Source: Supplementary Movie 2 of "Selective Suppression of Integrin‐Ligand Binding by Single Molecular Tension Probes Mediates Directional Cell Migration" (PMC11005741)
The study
The authors attach molecular tension probes to fibronectin-coated glass and test how mouse embryonic fibroblasts behave on them. Each probe carries a cyclic RGDfK peptide, which binds integrin αvβ3, and breaks at a set nominal force: 12 or 56 pN (double-stranded DNA probes) or 198 pN (PEG probe held by biotin-neutravidin).

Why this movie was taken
It is one of three movies using printed fibronectin islands of different diameter (1, 3 or 5 µm); this one uses 3 µm. The glass between islands is passivated with PLL-g-PEG to block adhesion. The left panel is a still drawing of the islands. The next three panels show live cells on islands with 12, 56 and 198 pN probes, left to right. Cells are unlabelled and appear in grey; red dots are the fibronectin islands. One image every 10 min for about 6 h, with a printed clock in minutes. Scale bars 50 µm.

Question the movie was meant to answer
How do the shape and area of cells on 3 µm islands behave over time, and do they differ between the three probes?

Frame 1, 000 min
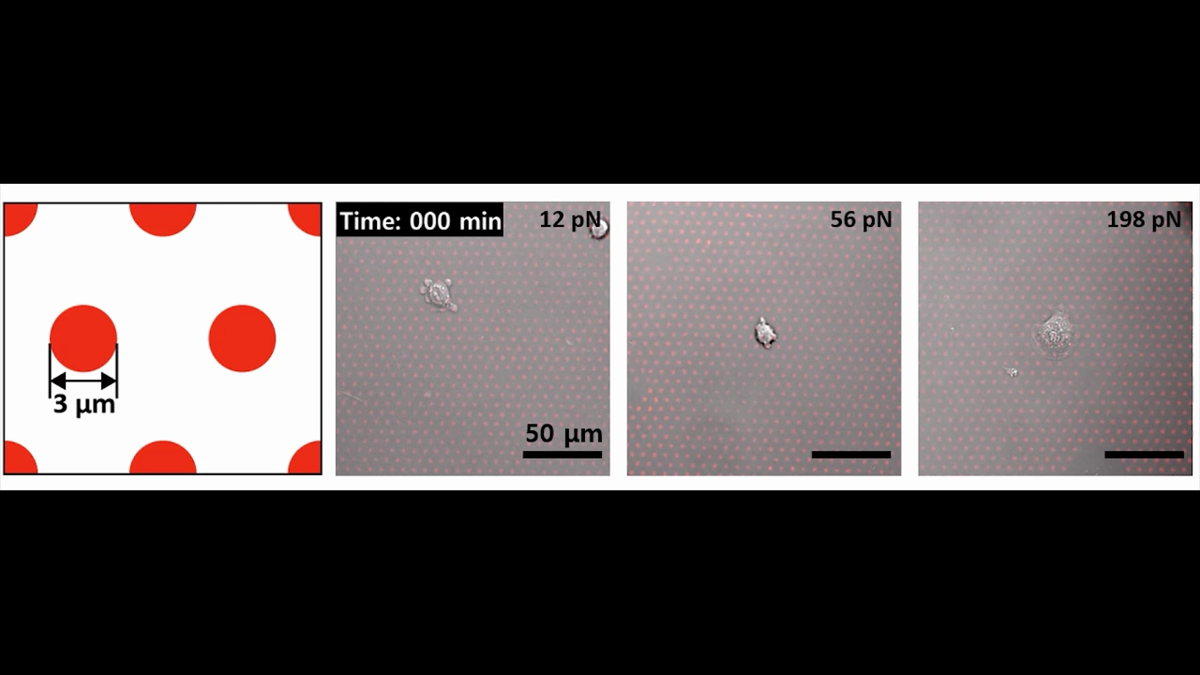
Mouse embryonic fibroblasts hold on to their substrate through integrins, which bind fibronectin or RGD outside the cell and couple through talin and vinculin to actin inside. Actin polymerisation pushes the lamellipodium forward, while myosin II pulls on the adhesions. In other work, that load reinforces an adhesion as long as its ligands hold. Here the cells can anchor only on 3 µm islands, so spreading means bridging about 4 µm of passivated glass to reach the next one. The probes cap the force each RGD-integrin bond can carry. In another fibroblast line, cells stayed spherical on 12 pN RGD tethers and spread only on tethers of 43 pN or more (PMC9719539). Whether the fibronectin under the probes is still open to integrins is uncertain. On this study's uniform surfaces a 12 pN cell stays round while probes vanish beneath it, yet a cell on probe-free fibronectin spreads, so the fibronectin is probably at least partly masked.

The cells are already attached and differ at clock zero. The 198 pN cell has spread furthest, with a thin, rounded lamella about 30 µm across that spans several islands and gaps around a thick granular centre. The 12 pN cell keeps a compact body with short, stubby protrusions, probably gripping or probing nearby islands. The 56 pN cell is smallest and most refractile, so it is thick and barely spread. This order does not follow probe strength, and single cells may differ in attachment time or cycle stage, so the time course must decide.

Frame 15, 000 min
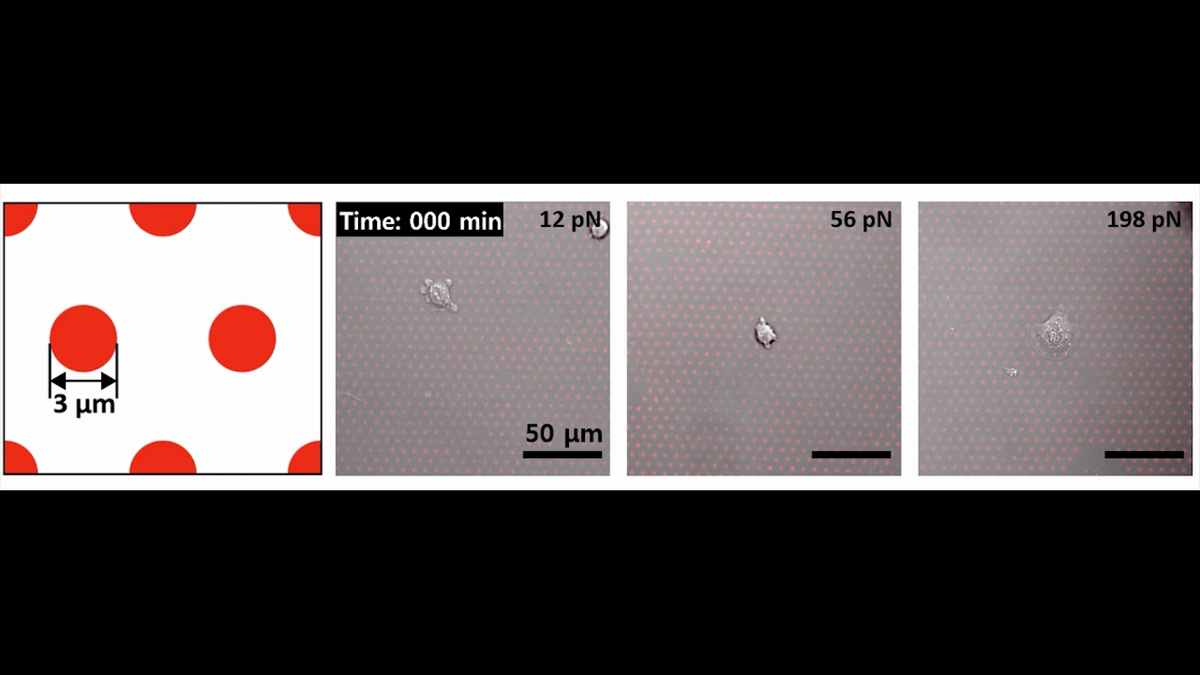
The three fibroblasts have not changed, and the clock still reads 000 min, so this is the same time point held on screen. The stillness therefore says nothing about whether adhesions are stable or probes are holding; even active lamellipodia would look frozen here.

The held view does sharpen one point about the 12 pN cell. Its stubby protrusions end in blunt, slightly swollen tips, and the longest tip appears to sit over a fibronectin island, with the cell narrowing behind it across passivated glass. That fits a cell gripping separate islands rather than advancing a continuous lamella, although overlap with an island does not prove that integrins are engaged there. Rounded tips could also be membrane blebs, and only their persistence or retraction at later time points would tell these apart.

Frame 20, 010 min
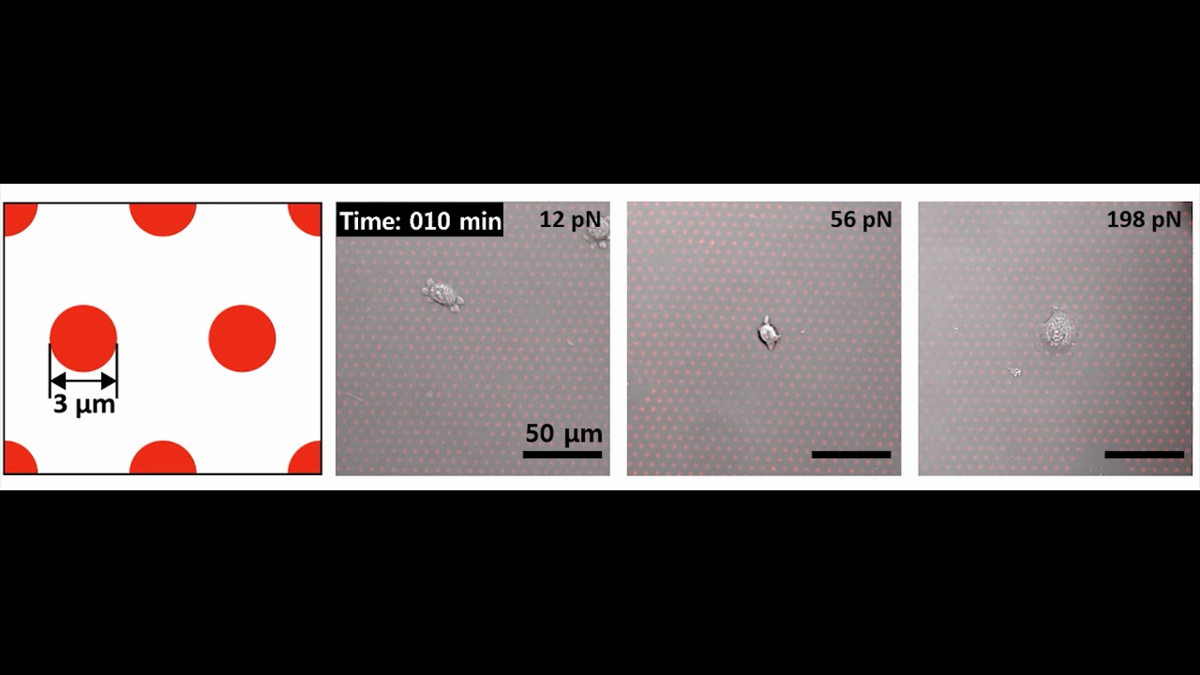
All three fibroblasts are remodelling their edges, and only the 198 pN cell has extended its sheet. Its thin rim now also runs around the upper flank, where at clock zero the body was nearly bare, and closes toward the small upper projection. The gain is modest, roughly a tenth in area. Its adhesions evidently support a continuous sheet so far, though that head start predates the movie and cannot yet be credited to the stronger probe.

The 12 pN cell has drawn out into an oval, with blunt protrusions now clustered at its two ends and fewer along its flanks. It probably keeps grips on islands at opposite ends while contraction narrows the body between them. Its knobs rearrange between successive images, so they are short-lived, which leaves the bleb explanation open.

The 56 pN cell stays thick and refractile. The short process it already had at its upper end has become thinner and straighter, and the opposite corner has tapered to a point. Such points suggest tethers under tension, or filopodia-like probes seeking the next island, rather than a broad lamellipodium.

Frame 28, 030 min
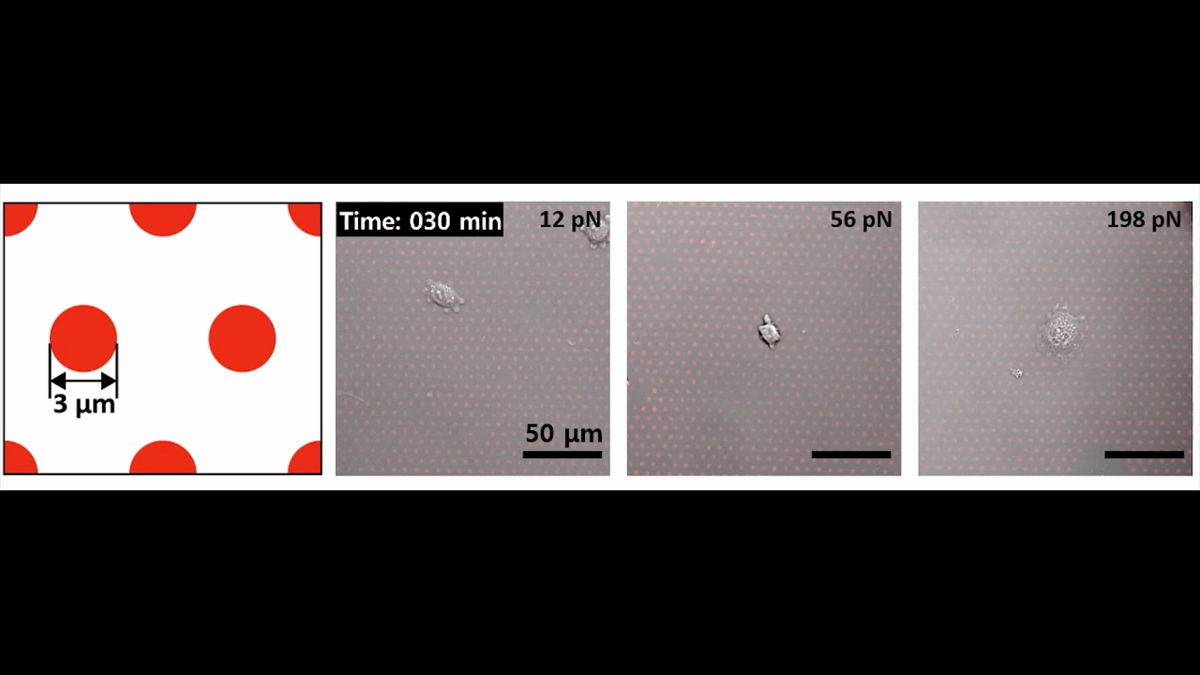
All three fibroblasts are still reorganising their grips on the islands, and only the 198 pN cell is plausibly reaching further out. Its smooth rim has become ragged, with small projections around the granular centre. The continuous lamella has probably given way in places to local protrusions that advance where they find fibronectin and stall over the passivated glass, though blebbing could also roughen the edge.

The 56 pN cell stays thick and small, but its body has turned angular, with some corners over or beside islands. That shape fits contractile actin pulling the edge taut between a few anchors. Its upper process persists, which favours a held attachment there, while the lower point has become a short knob.

The 12 pN cell still carries rounded knobs at both ends, fainter at the upper end and in new positions at the lower end, without clear spreading. Their turnover fits blebs or weak, transient grips, but does not show probe rupture.

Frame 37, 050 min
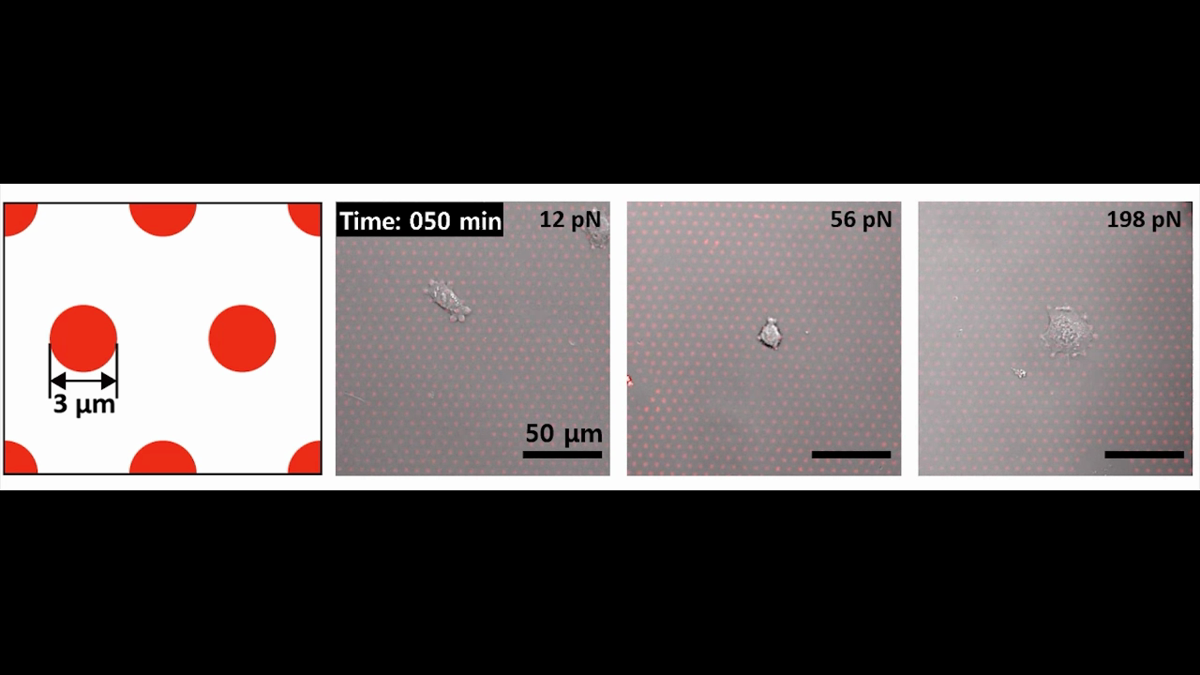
The 198 pN cell is rebuilding its margin from a fringe into anchored corners, and it gains width rather than area. Its ragged fringe has become an angular sheet, roughly 35 µm across, with pointed corners and straighter or inward-curving edges between them. Corners like these probably mark islands where integrins hold, while actomyosin pulls the free edge taut across passivated glass. The membrane drawn in between corners roughly cancels what the corners add.

The 12 pN cell has lengthened without broadening. Its lower end tapered to a single blunt tip by 40 min, then carried a cluster of rounded knobs by 50 min. This turnover favours blebbing, in which pressure pushes out membrane that has come away from the cortex, over stable island grips.

The 56 pN cell remains small and thick, but its angular body has rounded and its upper process has shortened to a neck, suggesting contraction around few anchors. With one cell per probe, the order still does not track rupture force.

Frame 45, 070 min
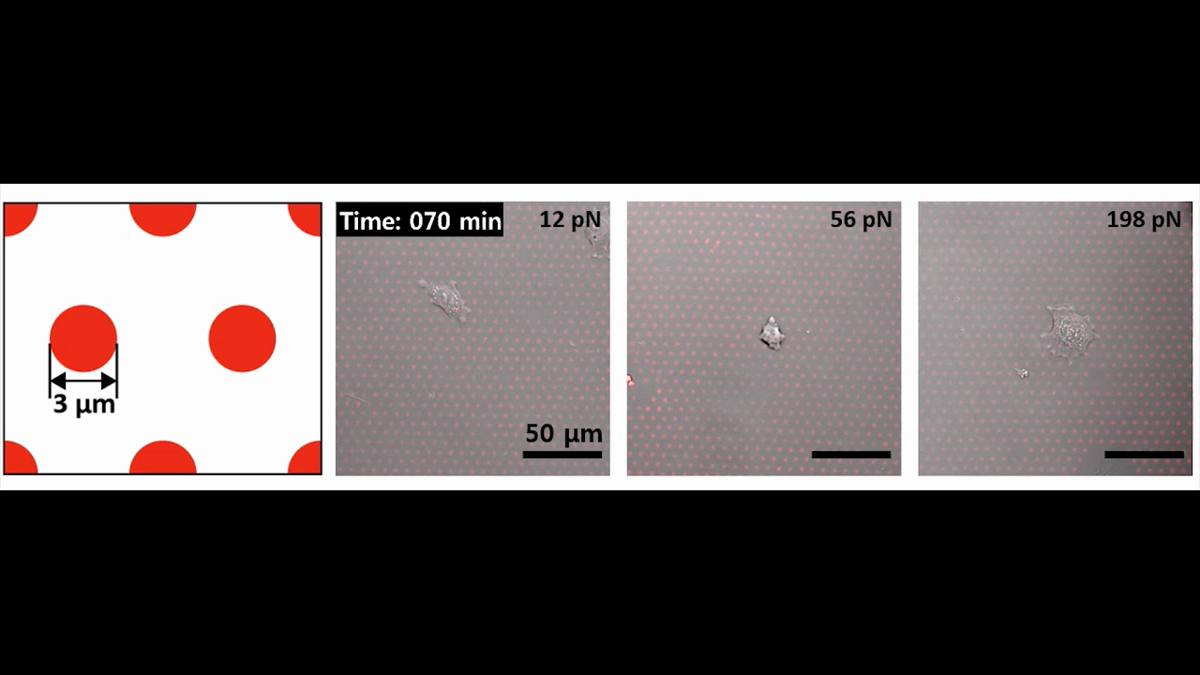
The 198 pN fibroblast is now consolidating its spread more than enlarging it. Its span stays near 35 µm, but the knobbly fringe has resolved into a thin, scalloped margin, with pointed corners joined by inward-curving edges. Several corners lie over or beside islands, and the concave flank persists through the interval. In other work on patterned adhesion, such arcs form when contractile actin bundles pull the free edge inward between anchored points. That strengthens the earlier reading of taut edges between island grips. A thin sheet now extends beyond the granular centre on its lower side, so protrusion continues locally.

The 12 pN cell has exchanged many of its rounded knobs for more angular edges and tapered ends, with little clear area gain. This suggests less blebbing and perhaps firmer grips, so a 12 pN limit has not prevented attachment.

The 56 pN cell has regained short corners around its thick body, but still has not flattened. It is probably pulling on a few close anchors.

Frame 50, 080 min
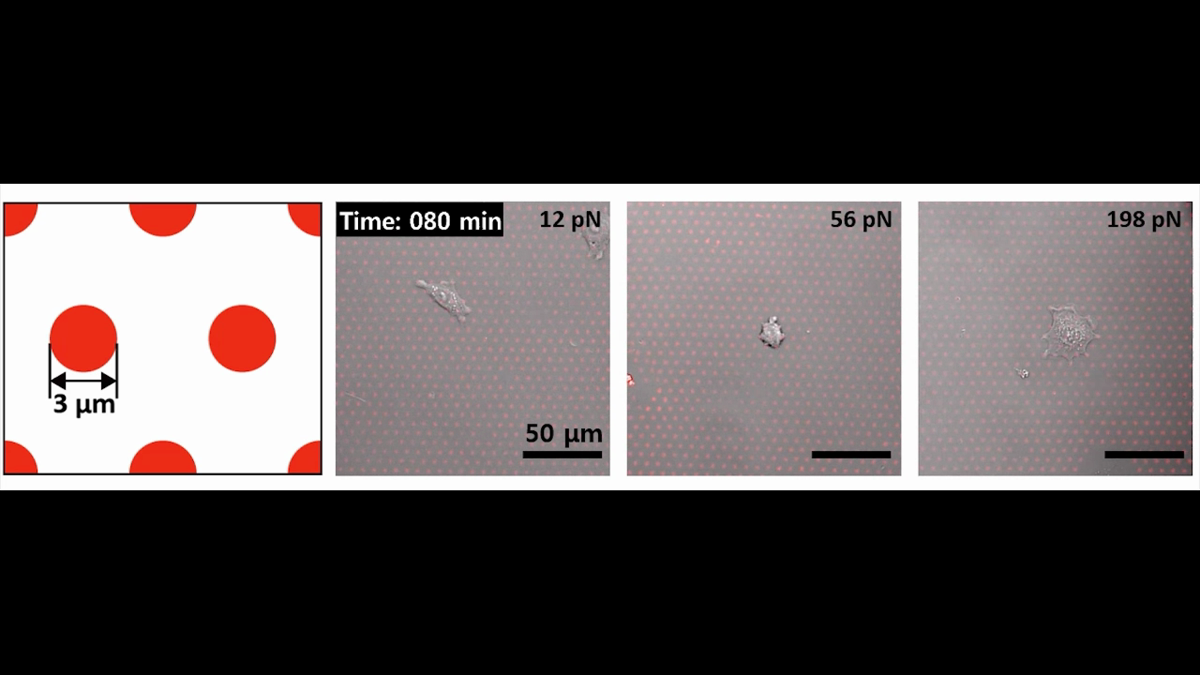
The 198 pN fibroblast is extending its grip locally while keeping its overall span. Its lower flank, ruffled and uneven at 70 min, has become a smoother, thin sheet ending in a new pointed corner near an island, while the neighbouring lower spike has shortened slightly. The lamellipodium probably crossed passivated glass there, found fibronectin and was then pulled taut. The concave upper flank persists, supporting anchored corners under sustained contraction. The granular centre looks finer and less lumpy, perhaps because the cell body is flattening.

The 12 pN cell has lengthened and narrowed, and the process at its upper end is longer. It is gaining reach rather than breadth, probably by holding at its two ends while its flanks draw in, so the angular edges at 70 min did not lead to broader spreading.

The 56 pN cell keeps its upper process, which has turned from a point into a rounded knob bent to one side, above a compact, many-cornered body. The contact there was probably reshaped rather than lost, and the cell still has not flattened.

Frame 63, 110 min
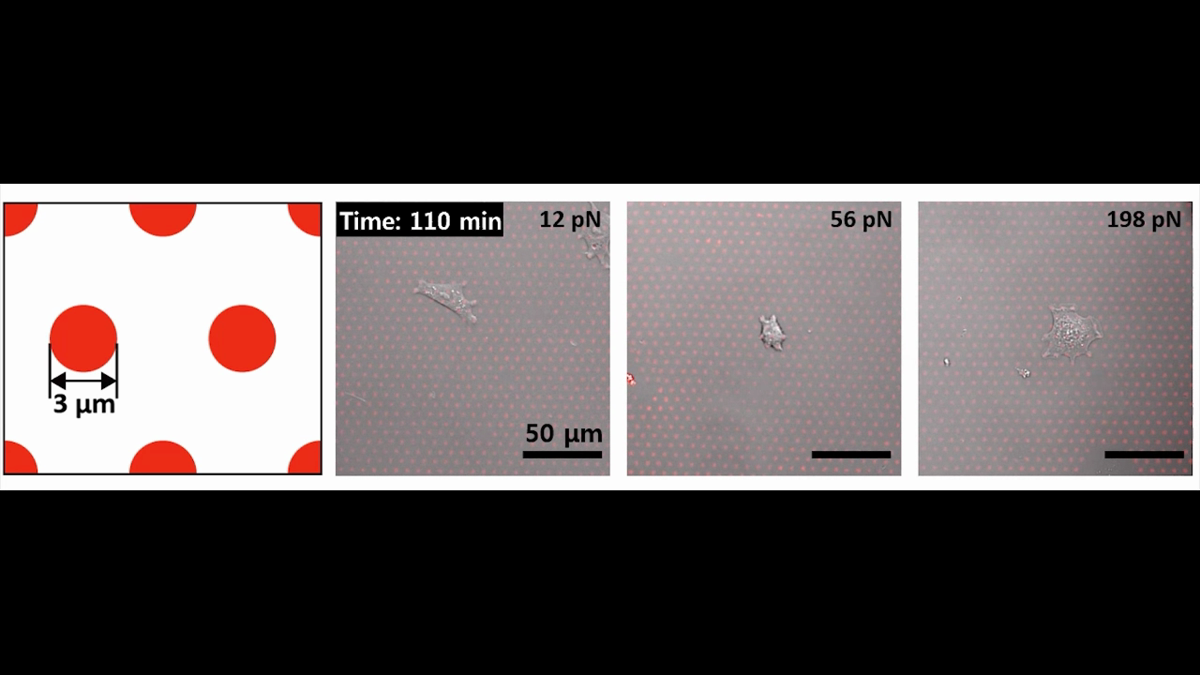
The 12 pN fibroblast is now broadening as well as lengthening, as its blebby edge gives way to one stretched between points. By 90 min its single upper process had fanned into a lobe with several small corners. By 100 min one flank had become a long, straight edge, while the opposite flank carried short points over or beside islands, joined by inward-curving arcs. This outline persists at 110 min, suggesting that the grips last at least ten minutes and that actomyosin tenses the edges between them. My 80 min note dismissed its broader spreading too early. Probably many weak bonds share the load on each island, or some fibronectin stays exposed between the probes; the movie cannot separate these.

The 56 pN cell has added a second upper process beside the first, so two horns now rise from a still thick body with several island-side corners. It is adding contacts slowly, with only a slight area gain.

The 198 pN cell keeps its scalloped, multi-cornered sheet with little area gain, so its anchors are probably holding. The 12 pN cell now shares this edge architecture, which weakens any simple link between tether strength and spreading.

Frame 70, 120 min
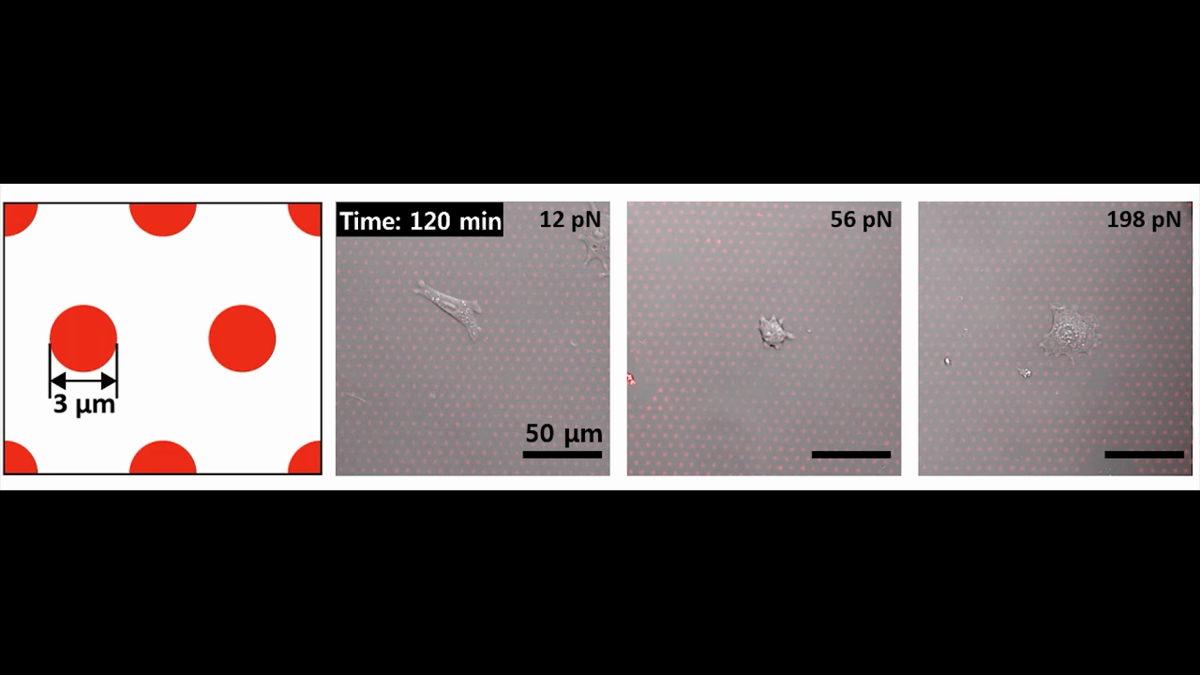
The 198 pN fibroblast is renewing its edge island by island. Its lower flank first pushed a thin sheet sideways, then settled into a scalloped margin with several short points over or beside neighbouring islands. Lamellipodial protrusion probably bridged the passivated glass, and new grips then let contraction draw in the edge between them. The upper edge also broke from one taut span into small corners, while the concave flank persists. Overall area changes little, so turnover is occurring around anchors that hold.

The 12 pN cell has become a smoother, longer spindle with a forked upper end and a broader lower end. Its middle has narrowed, so the broadening I noted at 110 min was not sustained. Grips at both ends probably bear the pull while lateral contacts release, but probe rupture cannot be seen.

The 56 pN cell first shortened its two upper horns into blunt knobs and rounded, then put out several short spikes and a longer process from one side. The body is still thick, but the cell is now reaching toward islands on more sides than before.

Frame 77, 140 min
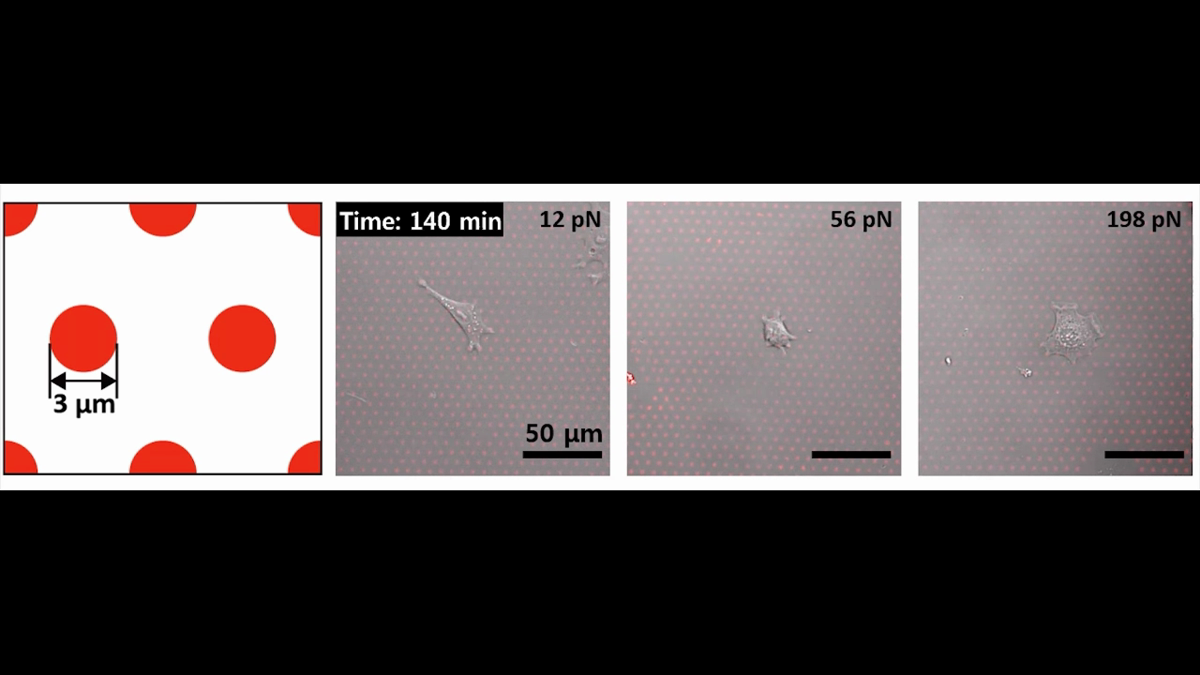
The 198 pN fibroblast is filling the gaps between its anchors with new membrane. At 130 min its margin was mostly spikes and inward arcs. By 140 min thin bands run along the top and upper right flank, each spanning neighbouring corners across passivated glass. Their ridged rims suggest lamellipodia that ruffle where they find no ligand, with actin probably growing sideways from gripped corners. The lower spike thickened, then shortened, while the concave flank held, so area changes little.

The 12 pN cell is becoming polarised and its body has started to move. Its forked upper end has collapsed into a thin tail with a knobbed tip that stays almost in place, while the opposite end has broadened into a cornered lobe. The oval structure that is probably the nucleus has shifted about 11 µm toward that lobe, which fits a lingering rear grip and a forming front.

The 56 pN cell has held the side process it sent out, now as a taut, tapered corner whose tip stays at one place, and has added thin spikes at its upper and lower edges. The edge between the upper and side contacts is straight, so tension is probably building across them and the body is beginning to flatten.

